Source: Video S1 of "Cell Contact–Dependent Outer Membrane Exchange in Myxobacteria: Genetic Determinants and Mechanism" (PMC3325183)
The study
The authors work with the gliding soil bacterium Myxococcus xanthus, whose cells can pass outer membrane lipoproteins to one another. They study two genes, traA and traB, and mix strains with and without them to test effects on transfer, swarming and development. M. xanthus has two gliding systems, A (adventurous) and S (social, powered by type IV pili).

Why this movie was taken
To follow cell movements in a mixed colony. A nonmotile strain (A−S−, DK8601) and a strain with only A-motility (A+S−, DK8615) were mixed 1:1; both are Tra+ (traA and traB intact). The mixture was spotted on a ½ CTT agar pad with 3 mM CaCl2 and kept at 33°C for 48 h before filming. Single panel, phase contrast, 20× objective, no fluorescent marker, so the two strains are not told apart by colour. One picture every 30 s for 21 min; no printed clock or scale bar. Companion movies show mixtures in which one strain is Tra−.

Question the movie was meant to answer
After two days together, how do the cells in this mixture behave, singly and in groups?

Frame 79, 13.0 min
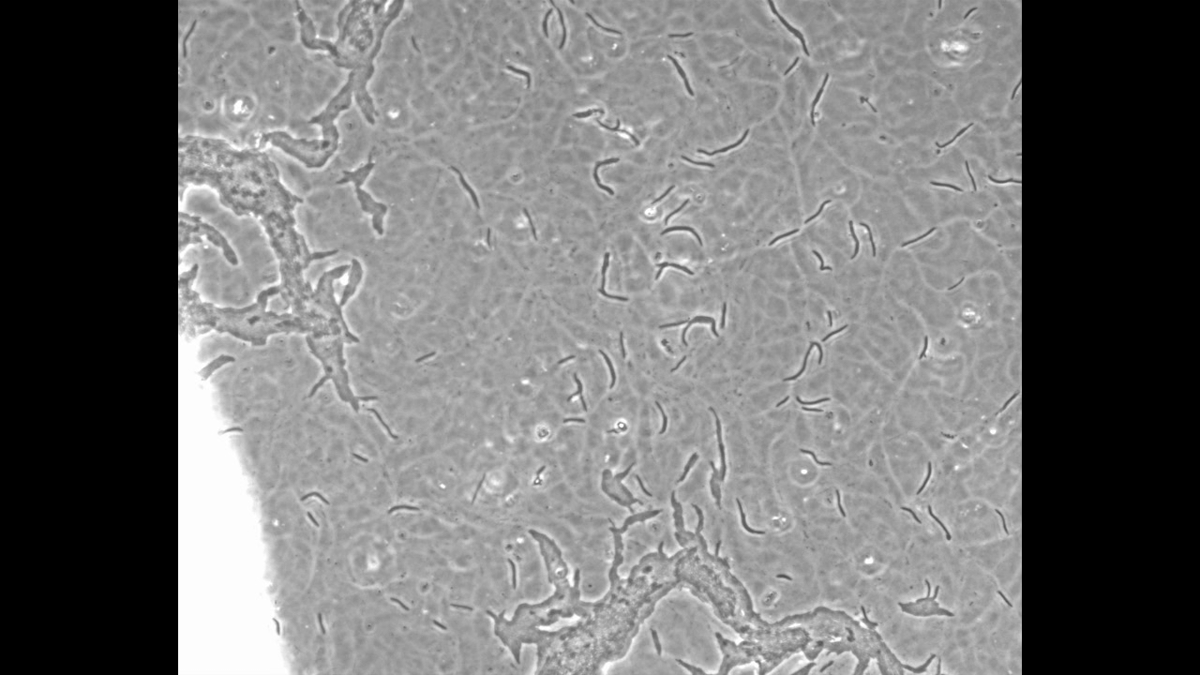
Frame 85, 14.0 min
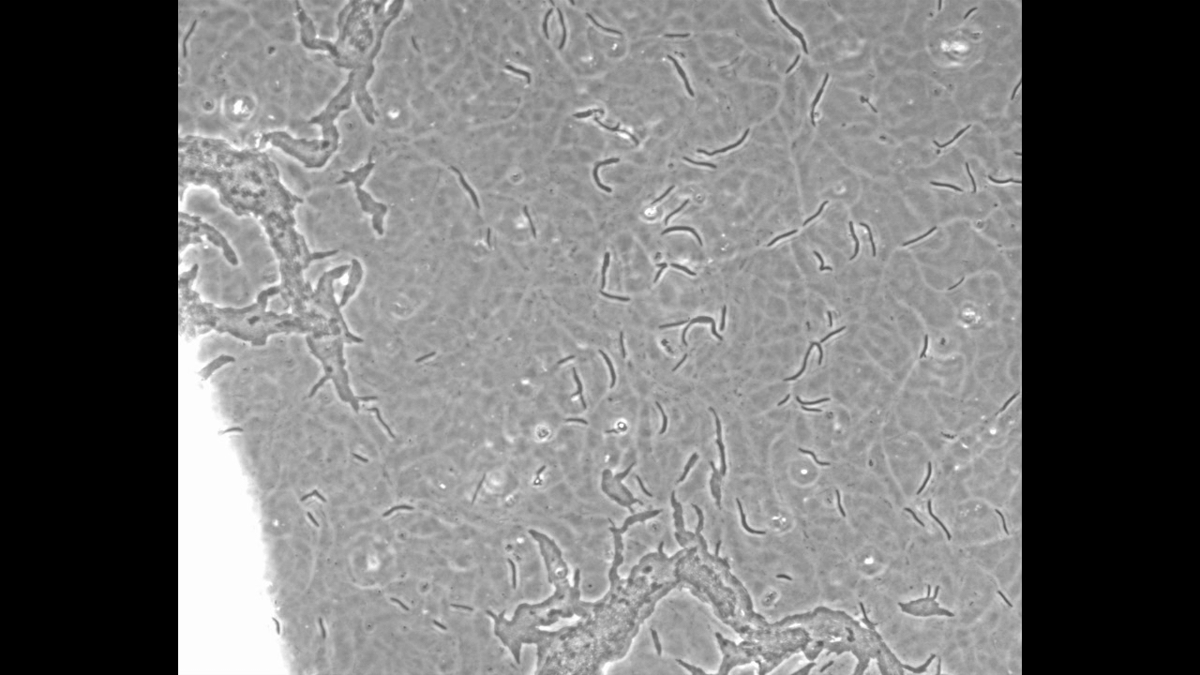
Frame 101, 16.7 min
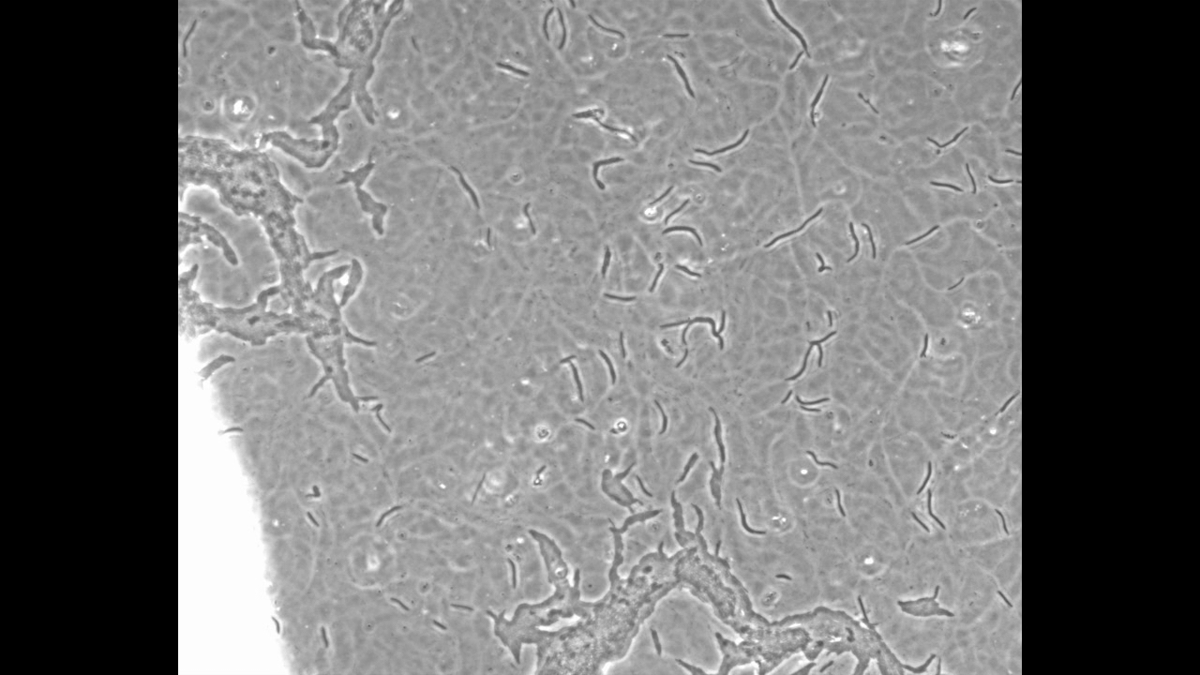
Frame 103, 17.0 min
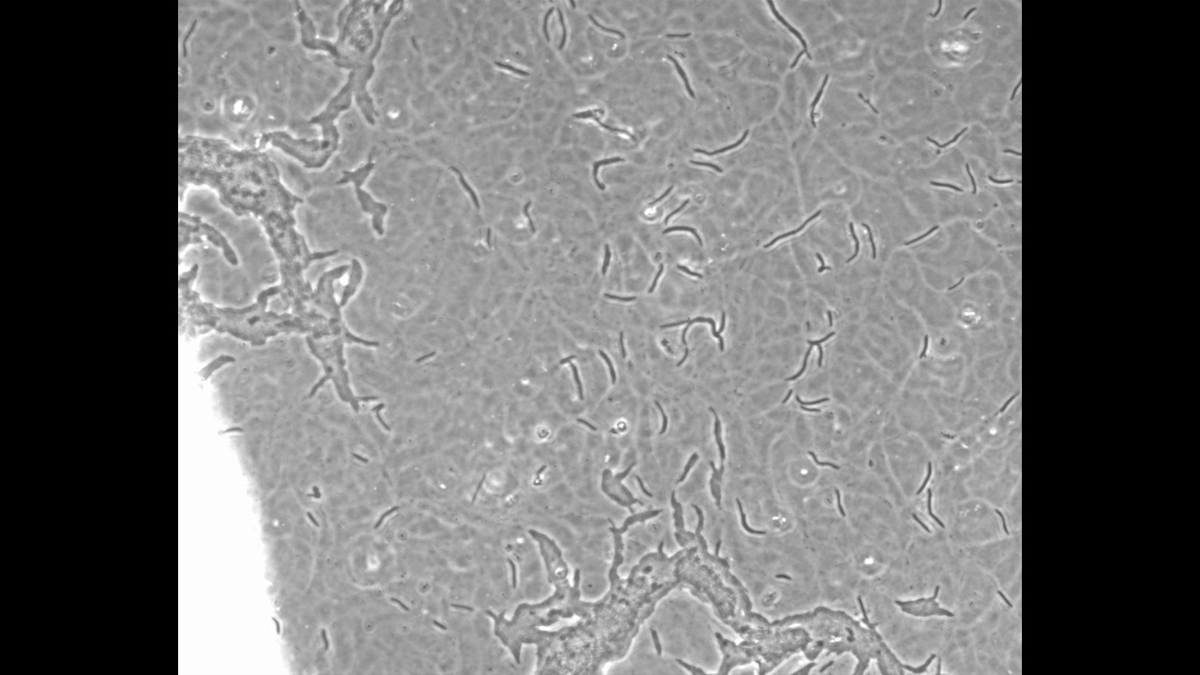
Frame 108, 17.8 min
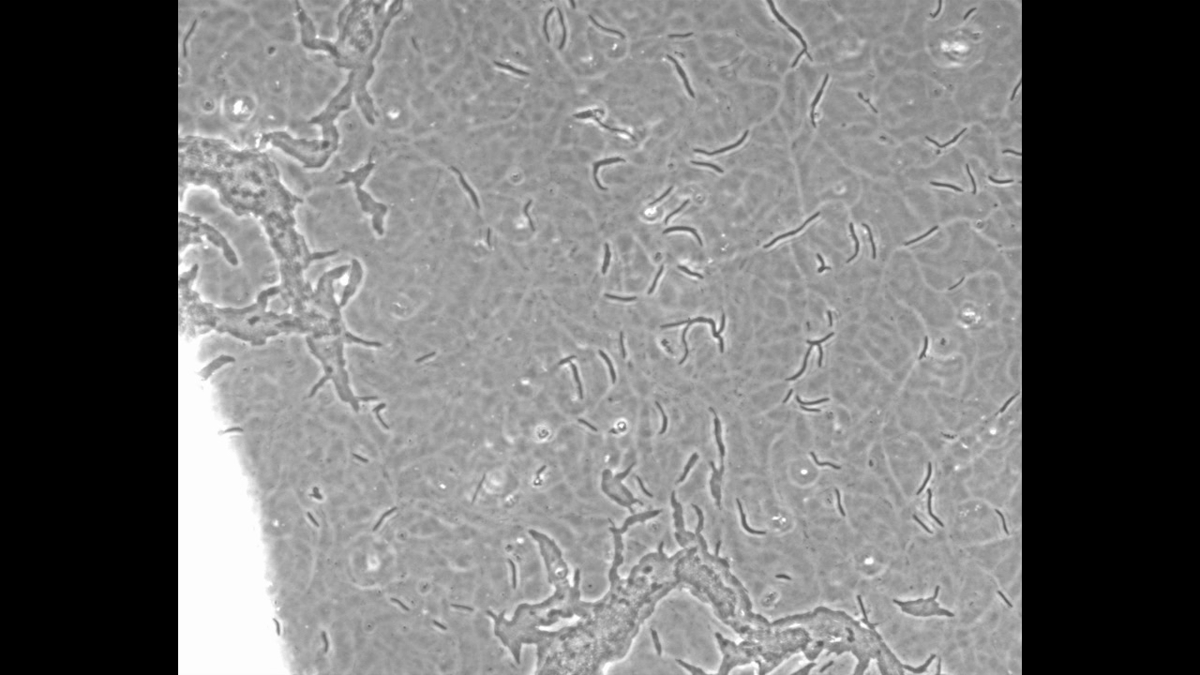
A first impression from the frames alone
A gliding rod folds at a sharp notch and closes into a thicker rod of about half the length, then stops travelling. Seen: the mover curls, develops a sharp apex at about 14 min, folds by 16.7 min, and by about 19.5 min is a short thick rod that does not reopen or travel before the end. Inference: it is either a single flexible cell making a stable hairpin or an end-to-end pair closing like a jackknife. The sharp hinge and the final length, similar to the short neighbour, favour a pair. A pair would turn a small polar contact into a long lateral one, greatly enlarging the area for outer membrane exchange. A hairpin would be unusual because bending stiffness should reopen it unless the halves adhere.

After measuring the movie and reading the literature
Gliding rods fold double, and can reopen
In a mixed colony of gliding bacteria, one long rod (or end-to-end pair of cells, which this movie cannot tell apart) stalls at its front, folds in half and ends as a short thick rod, while a second long rod in the same movie compacts and then reopens.

Not settled: whether the folding object is one cell or two. The decisive test, a membrane stain or strain marker, is not available in this movie, and the indirect measurements conflict.

What is seen, in one rod, is clear. While extended it is 30-33 px along its midline and 2.5-2.9 px wide. At 13-13.5 min its front tip stalls and then retreats, while the rear end keeps coming. The bend between them, by then at mid-body, buckles outward as a double-width stem. A thin tail is then drawn in, and by 20 min there remains a rod half as long and about 1.4 times as wide. The neighbour keeps its shape and drift is below 1 px, so drift and focus do not explain it. Total darkness falls by about a quarter, which halo overlap could cause but I did not test.

The first description needs trimming. The quiet end lasts one minute. Folding is also not one-way: this same rod began the movie as a hairpin and reopened, a second rod compacted to about 20 px and opened to 41 px, and one object in Video S3 partly folded and reopened. In S3 the nonmotile partner lacks TraA, so exchange between the strains does not seem to be required. I did not count all rods, so I give no frequency.

For a single flexible body: three bends stayed at fixed places on the agar while the rod slid through them, and none sharpened on reaching mid-body. For a pair: the fold is central, the halves match a short rod, the ends converge, the midline dims near the middle at frames 64-70, the hairpin mask broke near its apex, and the S3 object broke into pieces in the mask at one frame. I put a single long cell at about 50% and a pair or late-division cell at about 45%.

The source paper says isolated cells in this movie sometimes moved aberrantly. Its Fig S3 shows kinked chains and side-by-side pairs on TraAB overexpression, and U-bent single cells in the parental strain. Later work attributes Tra-dependent swarm inhibition to SitA1 toxin, which causes filamentation; applying that here is a lead only. Flexibility is already modelled. What remains new is the time sequence of one fold, so I score it as a new case of a known kind. The proposed benefit for membrane exchange is untested.

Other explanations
1. End-to-end pair jackknifing (about 45% including a late-division cell with two independently driven halves). For: points a-e above, a single-width tail at frames 109-118, and Fig S3 chains and side-by-side pairs on TraAB overexpression. Against: no extra kink when 3 of 3 bends reached or passed mid-body before the fold; no gap that persists from picture to picture.
2. Tilt or overlap with another cell (<5%): the stem grows as the arms shorten, peak darkness stays 58-67, and no other cell touches it. Against this dismissal: total darkness does fall by about a quarter.
3. Focus, drift, codec (<2%): neighbour keeps its shape, drift <=0.7 px.
4. Caused by the neighbour (<5%): a gap remains throughout.

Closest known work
Nearest: PMC3325183 (opened, passages and Fig S3): same movie, 'aberrant' single-cell motility, static kinked chains, side-by-side pairs and U-bent single cells. What is left as new is only the time sequence of one fold.
PMC5562445 (opened, passages): Tra-dependent swarm inhibition by SitA1, with target filamentation and lysis; no folding in the passages read.
PMC4014417 (opened, passages): flexible-cell model and bending in collisions; cites Wolgemuth 2005, Janulevicius 2010, Harvey 2011 (not opened).
PMC3721248, PMC6626042 (opened, passages): contact-dependent exchange and TraA/B clusters at contacts; no fold in the passages read.
PMC5349195 (abstract only): gliding cells bend occasionally.
Seven searches gave no title or abstract opening describing such a fold; absence from this search is weak evidence.

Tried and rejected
First tracker followed another incoming rod because of a coordinate error (redone in 16). Masks at frames 1-16 lose faint arms, so the first hairpin was judged by eye. My earlier wording '17-20 degrees everywhere' was wrong: the third bend is 22-28 degrees; it is still no sharper at mid-body than when near the front (26 degrees at fractions 0.84 and 0.53). Elongation argued from S1 versus S2/S3 rod length dropped: no scale bar, and S2/S3 may be scaled differently. The median for S1 includes debris and excludes curved rods, so 'unusually long' is approximate; three long rods (31-38 px midline) were chosen, not sampled. 'Stable end state' rejected. Two other places (lower panels) were contacts or ordinary bends. An exhaustive count of folds was not run.

